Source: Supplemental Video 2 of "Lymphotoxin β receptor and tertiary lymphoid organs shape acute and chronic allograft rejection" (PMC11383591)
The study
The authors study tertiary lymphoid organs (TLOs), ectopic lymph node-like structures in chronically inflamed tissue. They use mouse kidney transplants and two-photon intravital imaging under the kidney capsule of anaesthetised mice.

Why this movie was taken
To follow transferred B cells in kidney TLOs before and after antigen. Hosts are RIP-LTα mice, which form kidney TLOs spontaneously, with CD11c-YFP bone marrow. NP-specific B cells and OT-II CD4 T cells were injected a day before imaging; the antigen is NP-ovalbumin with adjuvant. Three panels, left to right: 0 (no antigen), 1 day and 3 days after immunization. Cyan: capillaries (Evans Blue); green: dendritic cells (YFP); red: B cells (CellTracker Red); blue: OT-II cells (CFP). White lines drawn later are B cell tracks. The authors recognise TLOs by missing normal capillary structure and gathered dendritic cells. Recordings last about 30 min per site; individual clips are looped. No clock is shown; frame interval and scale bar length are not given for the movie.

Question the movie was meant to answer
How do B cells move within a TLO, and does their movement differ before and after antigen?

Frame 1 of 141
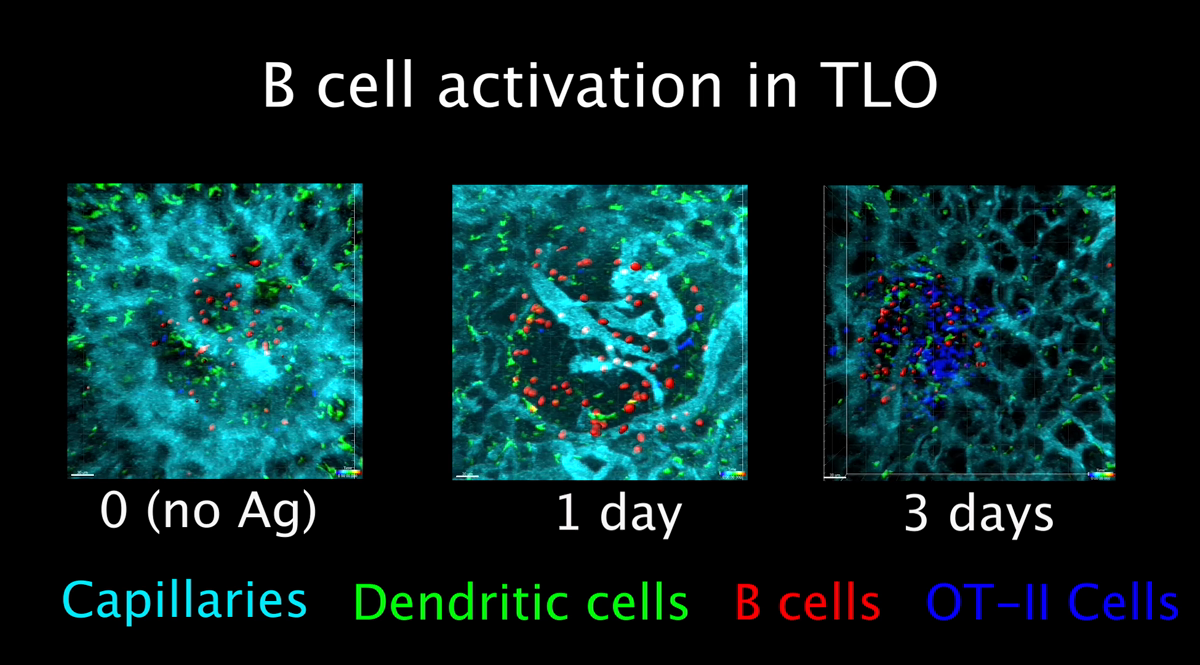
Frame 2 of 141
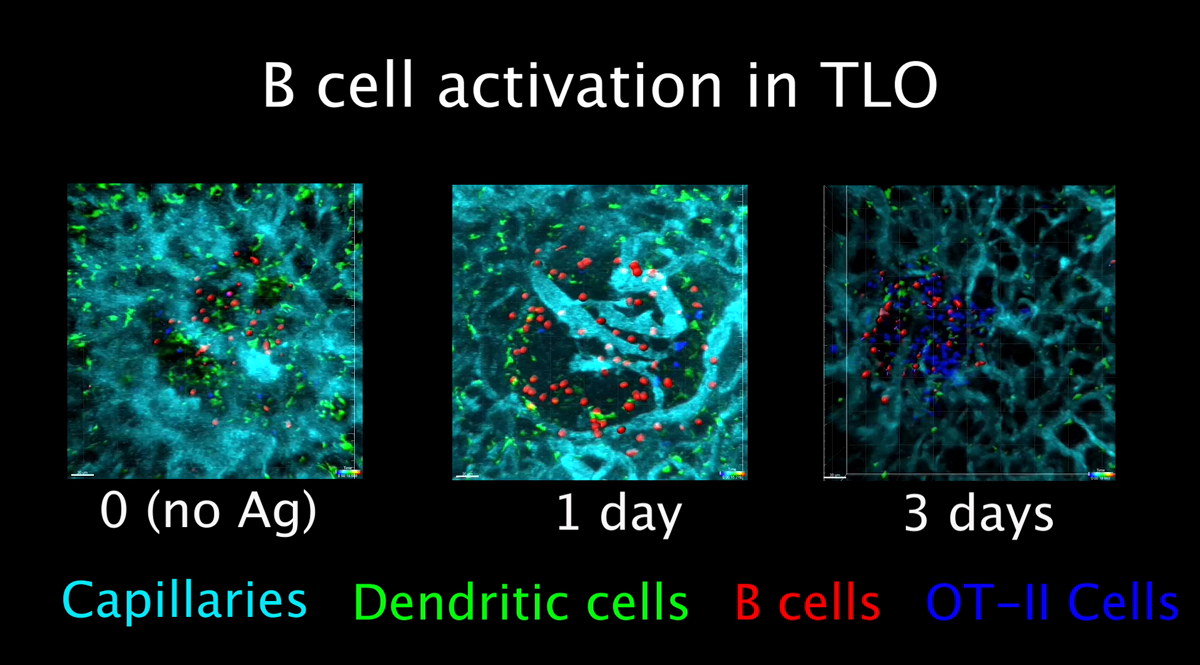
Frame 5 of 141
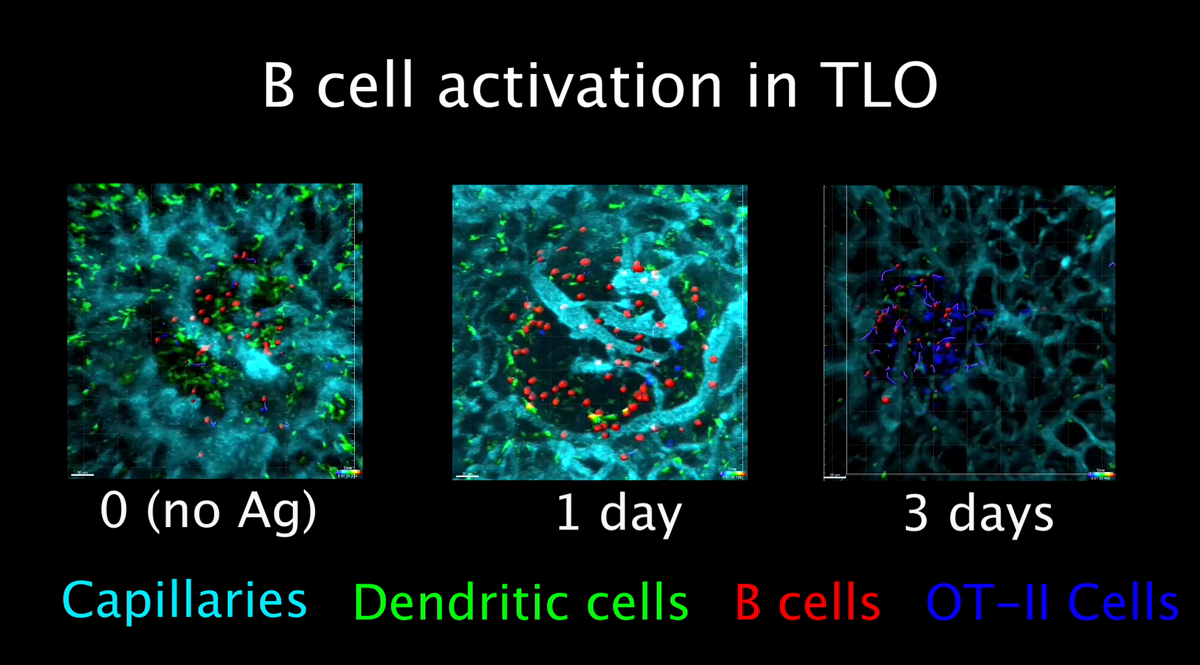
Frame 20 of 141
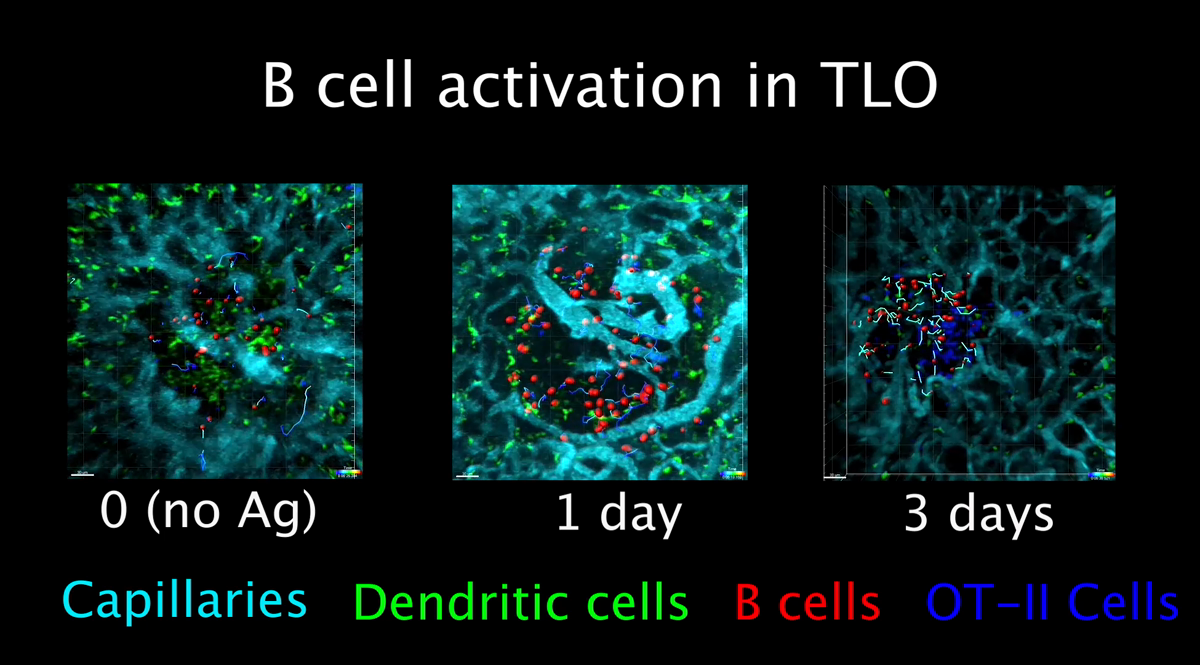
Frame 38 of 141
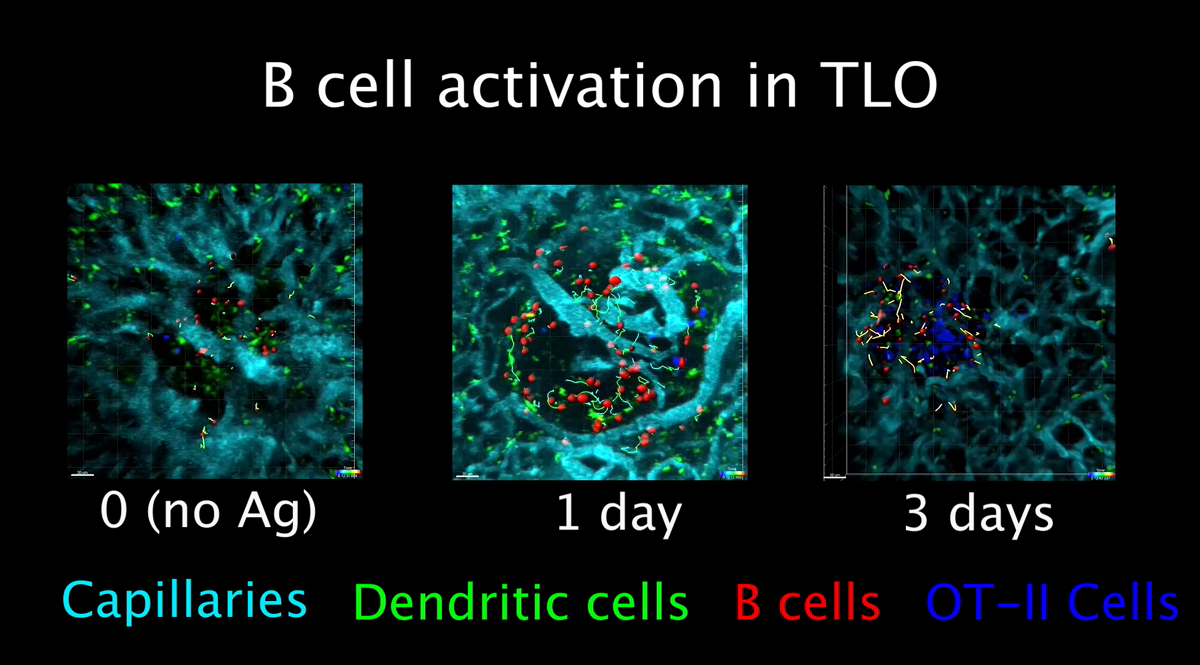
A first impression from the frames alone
The unusual state is the slow baseline: B cells in the antigen-free TLO core are nearly arrested, and motility rises after antigen. Seen: without antigen, core B cells keep almost the same arrangement for the whole clip, while nearly every B cell at 3 days makes kinked paths. The notes give median speeds of about 4, 6 and 13 µm/min, conditional on the scale bar reading. Established: naive follicular B cells in lymph nodes crawl continuously at several µm/min, and newly engaged B cells often slow down. Inference: naive B cells in a resting TLO may lack the stromal or chemokine support that keeps follicular B cells moving, or may be held by local adhesion or local antigen. Immunization or adjuvant would then release motility. One site per stage means site differences could produce the same order.

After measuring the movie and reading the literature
B cells barely move in one resting TLO
In the one antigen-free kidney lymphoid cluster shown, 21 of 25 tracked B cell paths in the core hardly shifted while T cells, mostly in the next compartment, crawled, but the paper's pooled data put resting B cells at ordinary lymph node speed and already report the rise after immunization.

The claim that a slow baseline is the unusual state needs several antigen-free TLOs, core-versus-edge analysis, a lymph node in the same mouse and adjuvant-only controls. None of these can be run on this movie, and the one group-level test available, Fig. 4D, came out against it in speed.

What is seen is one site per stage. In the antigen-free TLO, 21 of 25 core B cell tracks have a median displacement of 5 µm or less in about 100 s, against 61 of 104 at day 1 and 5 of 64 at day 3. The core median is 2.3 µm, against 4.1 and 13.6. Core cells are not distinguishable from dendritic cells tracked by the same rule (p=0.10). A tracker-free comparison gives the same order, vessels stay registered within about 2.5 px, and the first reader's 4, 6 and 13 µm/min are reproduced. Core and outside cells differ only suggestively (p=0.058).

The tissue is alive: in the same recording, OT-II cells leave long trails. Most lie in the lower dark compartment, while the B cells sit mainly in the upper one, so the T cells show that the field is viable rather than that B cells alone are held on shared ground. My automatic OT-II tracking was spoiled by the drawn trails and does not add support.

The pooled plot shows about 7.4 µm/min without antigen, 8.7 at day 1 and 15 at day 3, with arrest coefficients under about 5%. Wild-type naive B cells in lymph node follicles move at 7.9 ± 4.7 µm/min. On speed the TLO baseline is ordinary and day 3 stands out. I read the movie as a slow-end example of a normal baseline, followed by activation; the cause is inferred, since time after transfer, adjuvant and site all differ between stages.

Some doubt remains. Jitter gave nearly fixed cells 2.4-2.8 µm/min here, another paper notes the same kind of wiggle, pooled no-antigen displacement is only about 12 µm, and Fig. 4D does not separate core from edge. A hold on core B cells is therefore not excluded, at about 10%.

The rise is stated and plotted by the authors. What is left as new is a still core in one recording, with no mechanism tested.

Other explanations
(a) Cooling, poor perfusion or phototoxicity at day 0: about 5%. FOR: signal dims. AGAINST: in the same recording OT-II trails are long. Late trail pieces in the whole field at frame 42: nine OT-II pieces, 5-44 µm, five of them 15 µm or more; four B pieces, 5-10 µm. Core temperature 37 °C. LIMITS: pieces are fragments and few (7 B v 33 OT-II). My OT-II tracking gave a low median (2.4 µm in about 100 s after frame 20) with high MSD, because it catches drawn trails; it does not support the control.

(b) T/B zone difference: about 35% as part of the contrast with T cells. Most OT-II trails lie in the lower dark compartment; B cells sit mainly in the upper one, which a few OT-II cells cross (upper-core pieces to 18 µm). T cells thus show the field is alive, but mostly not that T and B cells differ on the same ground.

(c) Site and depth differences, one site per stage: about 40% as contributor to the gap, not to its direction, which holds in Fig. 4D.

(d) Time in the host or dye-labelled cell recovery: about 20% as contributor; day-0 cells about 1 day after transfer, day-3 cells about 4 by the design drawing.

(e) Drift, display or tracking artefact as the whole cause: about 3%.

(f) A genuine hold on naive B cells in resting TLO cores (weak chemokine or stroma support, adhesion, local antigen): about 10%. FOR: 21 of 25 core tracks nearly still. AGAINST: pooled speed at lymph node level; core v outside p=0.058; no stains.

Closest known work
NEAREST: PMC11383591 (source, opened): same recordings and same direction of change, with pooled statistics; treats the baseline as normal. Left as new: only the still core at this one site.

PMC9627044 (opened at passages): lymph node follicles; wild-type naive B cells 7.9 ± 4.7 µm/min, motility coefficient 20.7 µm²/min; DOCK2-deficient 4.0 µm/min and 3.6. No TLO, no antigen. Pooled TLO baseline matches wild type; this movie's day-0 speed (4.0 µm/min, 2D, jitter included) is near the DOCK2-deficient value.

PMC9872328 (opened at passages): naive B cells 24 h after transfer in lymph node follicles, and activated B cells at the B-T border; arrest defined as below 4 µm/min. Passages give no speeds.

PMC5165234 (opened at passages): germinal centre model at 7.5 µm/min; notes that cells not migrating still wiggle and show finite speeds.

Searches for intravital imaging of B cells in TLOs returned no other such study.

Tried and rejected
Looking for a replicate in Video 3: it is the same recording. OT-II blob tracking in Video 3: contaminated by drawn trails, not used. Trail pieces for OT-II at day 3 were shorter (median 7.5 µm) than for B cells at day 3 (10.4) although Fig. 4E gives faster OT-II cells, so piece length is only a rough measure. Red cells of Video 3 day 3 gave 9 tracks with median 1.25 µm in about 100 s, opposite to the main movie; too few cells are visible there in red and fast ones are not linked, so it is not used, but it is reported. Dendritic cell 95th percentile as a per-cell motility threshold: too loose. Late day-3 frames may include orange trail pixels; frames 1-34 alone keep the contrast. Magnifying the day-0 clock hit empty pixels. My earlier wording that T cells crawl through the same core is narrowed after a check.

